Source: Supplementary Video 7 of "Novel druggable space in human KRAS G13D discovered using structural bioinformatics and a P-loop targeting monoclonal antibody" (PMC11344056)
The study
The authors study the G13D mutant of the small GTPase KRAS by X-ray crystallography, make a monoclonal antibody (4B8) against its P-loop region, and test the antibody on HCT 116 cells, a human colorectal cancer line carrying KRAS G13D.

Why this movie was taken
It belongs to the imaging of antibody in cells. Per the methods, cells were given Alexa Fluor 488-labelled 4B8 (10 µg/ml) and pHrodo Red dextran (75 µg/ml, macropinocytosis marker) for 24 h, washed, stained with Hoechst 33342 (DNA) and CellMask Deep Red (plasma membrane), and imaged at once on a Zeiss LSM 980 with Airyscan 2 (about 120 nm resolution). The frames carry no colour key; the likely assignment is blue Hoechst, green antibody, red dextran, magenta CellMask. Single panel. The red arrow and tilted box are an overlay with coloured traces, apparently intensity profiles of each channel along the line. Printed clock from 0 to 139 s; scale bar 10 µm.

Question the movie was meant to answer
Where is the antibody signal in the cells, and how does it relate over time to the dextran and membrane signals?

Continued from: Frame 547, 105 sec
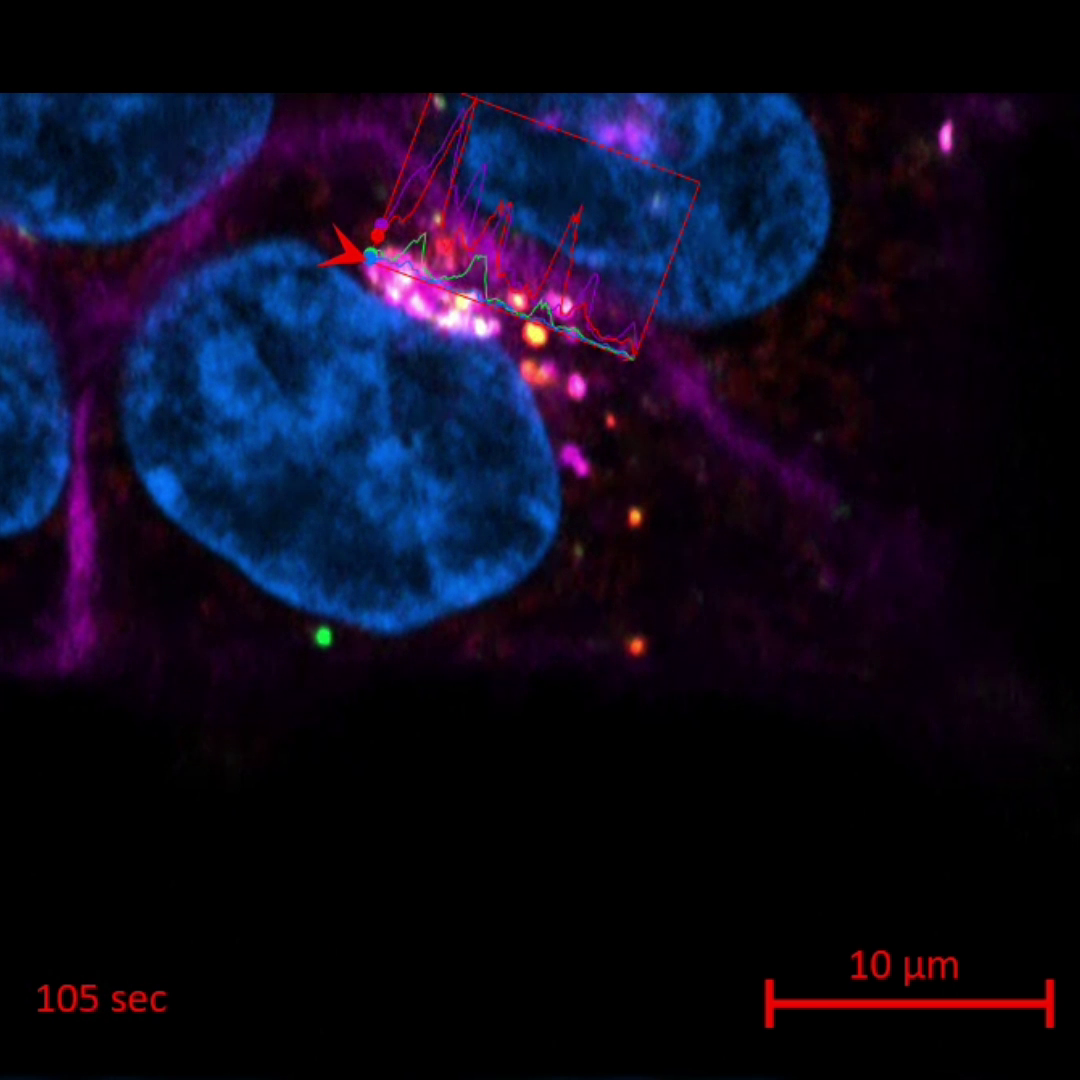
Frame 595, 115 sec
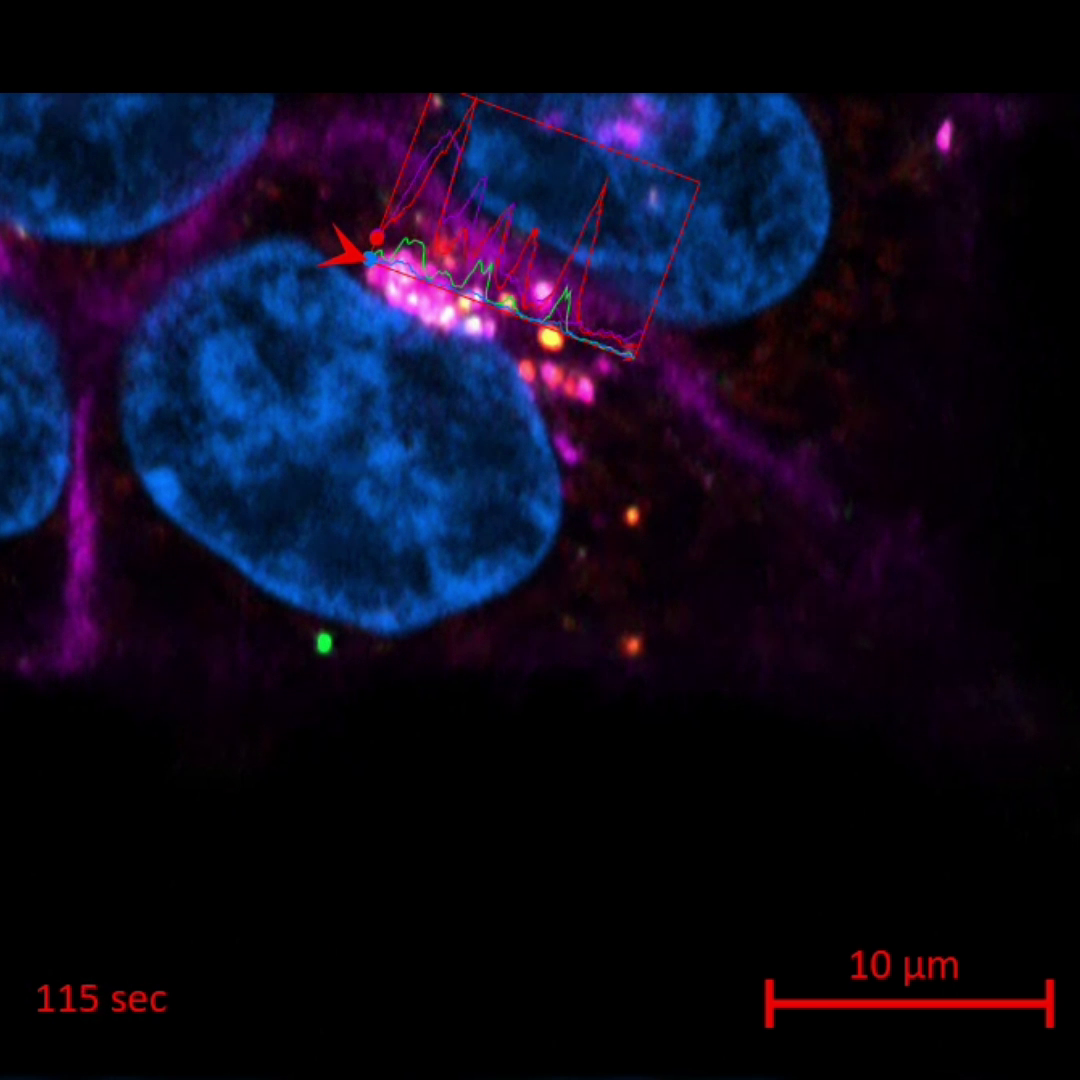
The profiled vesicle extends its outward run by about 0.5 µm and parks from about 110 s, so its motor engagement or release from a tether was brief. Its 4B8 and dextran peaks travel together, then recover with a small drift back toward the sampling line, confirming that the earlier fall was a sampling effect rather than lost antibody. The smaller double-labelled vesicle left behind shifts about 0.4 µm back toward the perinuclear store, so neighbouring compartments move independently.

Farther out, the CellMask-rich vesicle near the nuclear edge keeps moving outward, by about 0.7 µm until 108 s, then falls back. A small dextran-rich vesicle pauses until about 108 s, then covers most of 1 µm in roughly 2 s to meet it; that speed fits microtubule transport, probably by dynein. They form one elongated body from about 110 s. Dextran-rich and CellMask-rich spots are resolved again by 115 s, but the dextran-rich one lies on the nuclear side, where such a spot already flanked the CellMask-rich vesicle at 107–109 s. The newcomer's fate is therefore unclear: it may be docked, overlapped or fused.

Two peripheral double-labelled vesicles stay nearly parked, and the juxtanuclear antibody punctum shifts only about 0.2 µm. No cytosolic antibody release is evident.

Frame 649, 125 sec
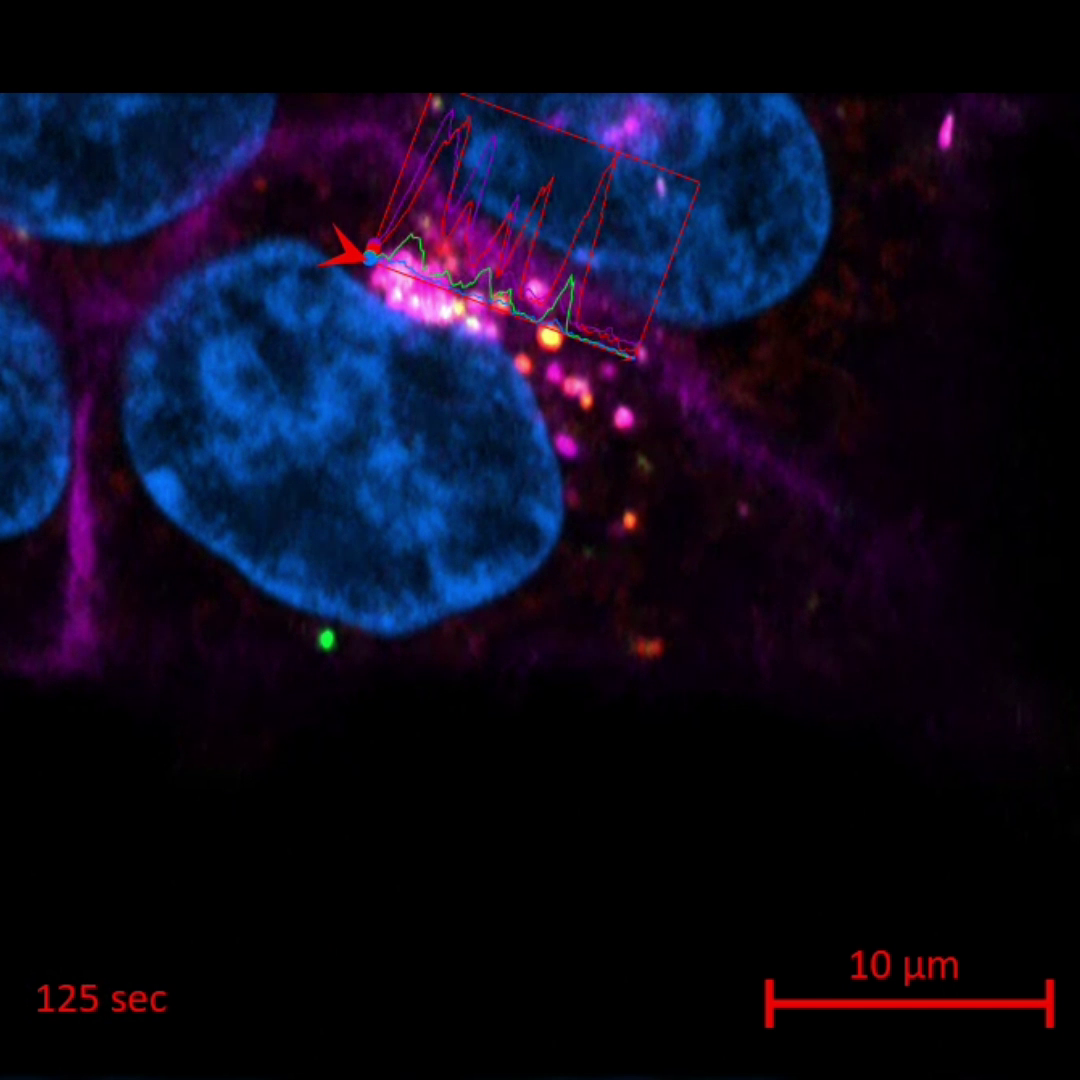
The endosomes clustered beside the nucleus part company, as expected if at least some of their contacts were temporary tethering. The CellMask-rich vesicle stays put until about 116 s, runs roughly 1.7 µm outward at about 0.3 µm/s, then parks from 122 s. This is probably a kinesin-driven burst on a microtubule. A small dextran-rich spot sits against it at 120–122 s, so the vesicle that met it earlier may have travelled with it. Its dextran-rich neighbour on the nuclear side lags behind, moving well under 1 µm. That one shows clearer 4B8 signal by 119 s, then resolves into two parts, one richer in CellMask and one in dextran. The likeliest explanation is a second vesicle overlapping it, though membrane sorting is possible.

The double-labelled vesicle nearest the free edge creeps about 0.6 µm outward while dimming and broadening. Loss of focus could explain this, so it does not show cargo release. The profiled vesicle stays parked, with its 4B8 and dextran peaks paired, while the juxtanuclear antibody punctum shifts less than 0.2 µm. Antibody remains confined to puncta, with no evident cytosolic release.

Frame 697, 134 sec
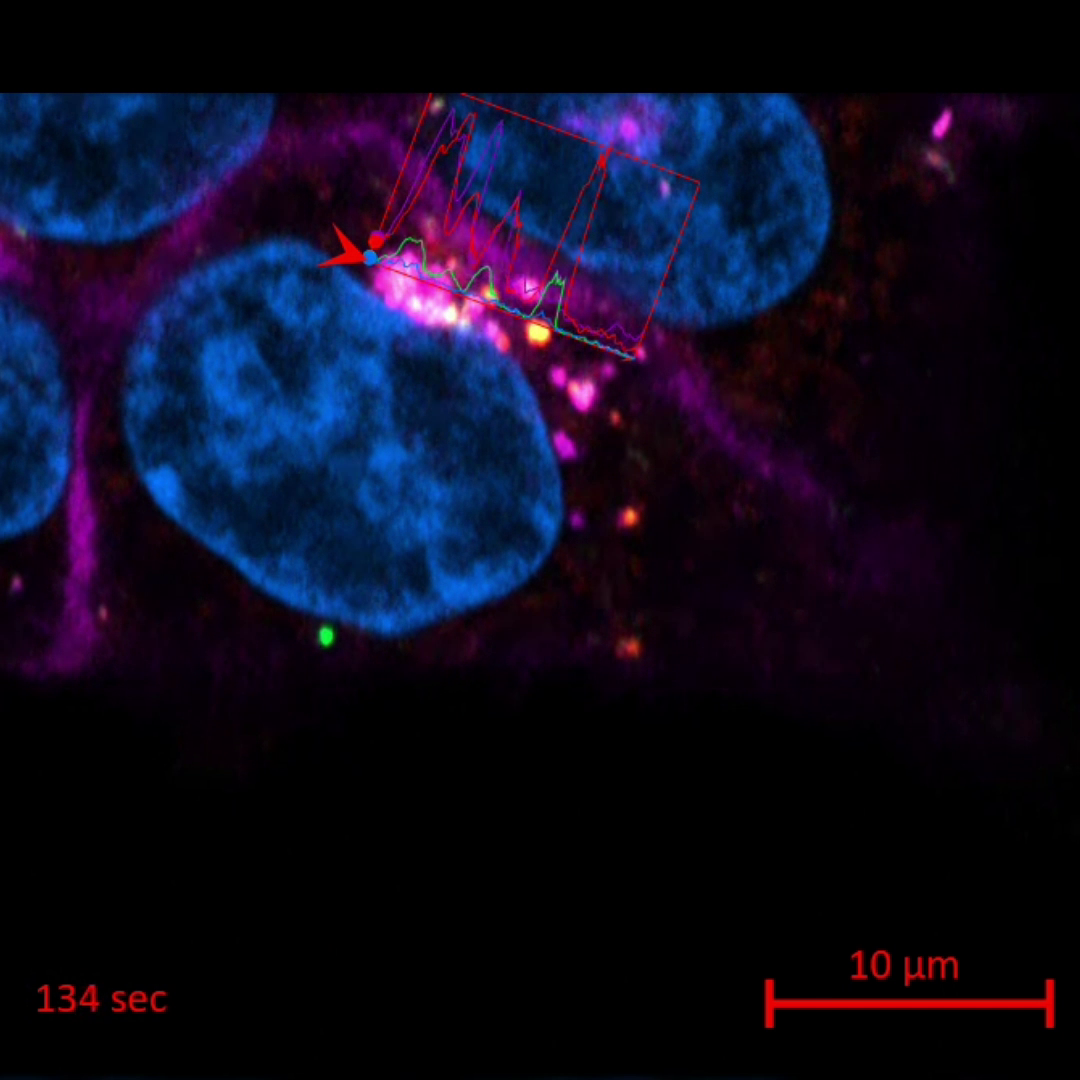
Endosome runs keep being undone. The CellMask-rich vesicle that had run outward is parked until about 127 s, then retraces roughly 1.5 µm at about 0.25 µm/s to rejoin its group beside the nuclear edge. A switch from kinesin to dynein probably reverses it. It leaves a small dextran-rich spot behind, resolved by about 132 s near where it had parked; a docked vesicle that was not carried back would explain this. By 134 s the returning vesicle and its group form one compact, lobed body; given the earlier separations, docking is likelier than fusion.

Farther along the nuclear edge, a dextran-rich vesicle slides about 1 µm to the margin of the perinuclear store, mostly by 130 s. The profiled vesicle follows by only about 0.4 µm, its 4B8 and dextran peaks still paired.

The double-labelled vesicle near the free edge becomes compact again by about 130 s, supporting defocus or motion as the cause of its earlier broadening, then steps about 0.6 µm nucleus-ward after 132 s. The juxtanuclear antibody punctum stays parked, and no cytosolic release is evident.

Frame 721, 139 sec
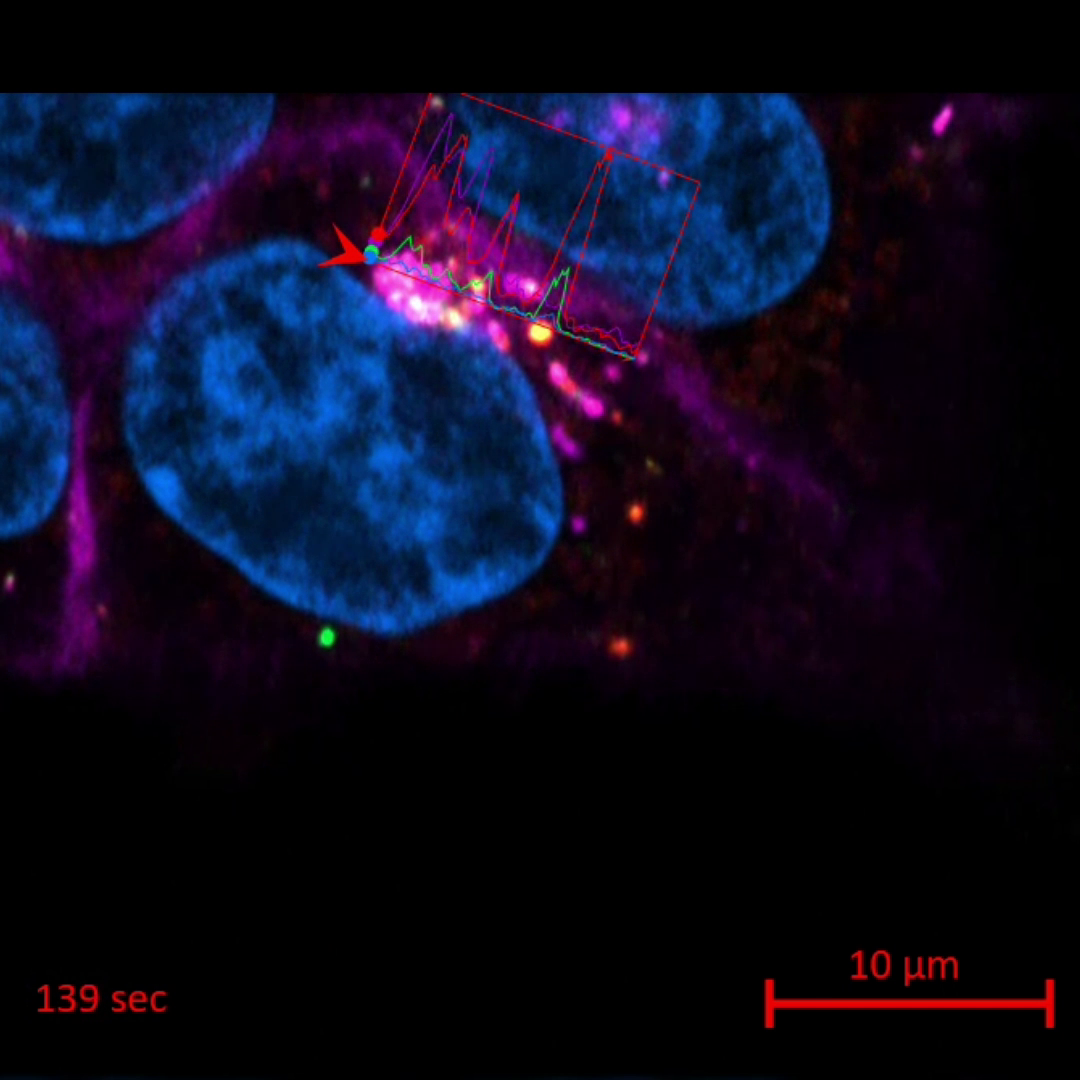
The clustered endosomes beside the nuclear edge pull out into a chain, so the compact, lobed body at 134 s was probably docked vesicles rather than one fused organelle. From about 135 s it lengthens, and by 139 s it forms a roughly 2 µm row that includes the neighbouring spot nearer the perinuclear store. CellMask-rich ends flank a dextran-rich middle. Vesicles lined up along one microtubule could explain this; a membrane tubule drawn out by motors is also possible, and the markers cannot separate the two.

The profiled vesicle is nearly parked, its 4B8 and dextran peaks still paired, and the juxtanuclear antibody punctum barely moves. Both remain bright in 4B8, whereas antibody has by now faded by about a third in the perinuclear store and by roughly two-thirds in peripheral puncta since the first 20 s. Uniform bleaching would have dimmed the bright puncta too, so loss from the focal plane, sorting or breakdown is likelier.

Over 139 s, 4B8 thus appears mainly in vesicles, many moving with dextran, as expected for macropinocytic uptake. A separate dextran-poor pool also persists. No cytosolic release is evident, though dilute free antibody could go undetected, and the movie does not show 4B8 binding KRAS.

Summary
HCT 116 cells hold internalised 4B8 in an endosomal system. If the likely channel assignment is right, antibody, dextran and CellMask overlap in a dense juxtanuclear cluster at 0 s, probably late endosomes and lysosomes loaded over the preceding 24 h. This store persists to 139 s, while outlying vesicles run about 1–2.5 µm, mostly at 0.2–0.5 µm/s with brief steps near 0.7 µm/s, pause and often reverse. Nearby vesicles move independently, so motors and tethering explain this better than bulk flow; in other cells, dynein and kinesin give endosomes such bidirectional, stop-and-go motion [PMC9845747]. Vesicles also meet without clear fusion: some that seemed to merge later looked separate (82–98 s), and the compact group at 134 s became a chain by 139 s. The profiled vesicle approaches the store until about 80 s, with a small reversal at 31–39 s, leaves after 100 s and parks near it, keeping both cargoes throughout. In macropinocytosis generally, such traffic brings fluid cargo to degradative compartments; degradation itself is not shown here.

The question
Partly answered. The movie clearly places most visible 4B8 in puncta and the juxtanuclear cluster, with little continuous signal along CellMask-labelled borders (0, 29, 69, 105 and 139 s). In Supplementary Video 6, if the channels are the same, several other cells also hold the antibody signal in puncta and juxtanuclear clusters. Many puncta here also contain dextran, and the profiled vesicle's two peaks repeatedly shift together (0–6, 13–29 and 98–115 s), so they share a compartment or a stable pair. Some puncta are antibody-rich and dextran-poor, so overlap is incomplete. CellMask overlaps both in the cluster but often peaks elsewhere along the profile. The movie does not show entry, prove macropinocytosis as the sole route, exclude dilute cytosolic antibody, or show binding to KRAS.

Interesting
The antibody-rich, dextran-poor punctum beside the nucleus stays bright and moves only about 0.3 µm in 139 s. It could be a non-acidic compartment, a separate uptake route or an antibody aggregate, perhaps outside the cell. Its persistence is certain, its identity is not. Test with acid wash or surface quenching, Rab5/LAMP1 markers, a pH-insensitive dextran and control IgG.

Antibody signal fades by about a third in the cluster and two-thirds in peripheral puncta between about 20 and 125 s, while peripheral dextran falls much less. The juxtanuclear punctum and profiled vesicle keep their antibody signal, which argues against uniform bleaching; vesicles leaving focus, sorting, recycling or degradation remain possible. Confidence is high in the fading, low on the cause. Test with single-vesicle ratios in 3D, fixed-sample bleaching controls, and bafilomycin or protease inhibitors.

CellMask-rich vesicles become more evident near the nuclear edge: after an early dip, their area roughly doubles between about 80 and 125 s. Newly internalised membrane may be reaching older, cargo-loaded endosomes; my confidence is moderate that they become more visible, low on the cause. Test by CellMask pulse-chase at 37 °C versus 4 °C and with dynamin or macropinocytosis inhibitors.

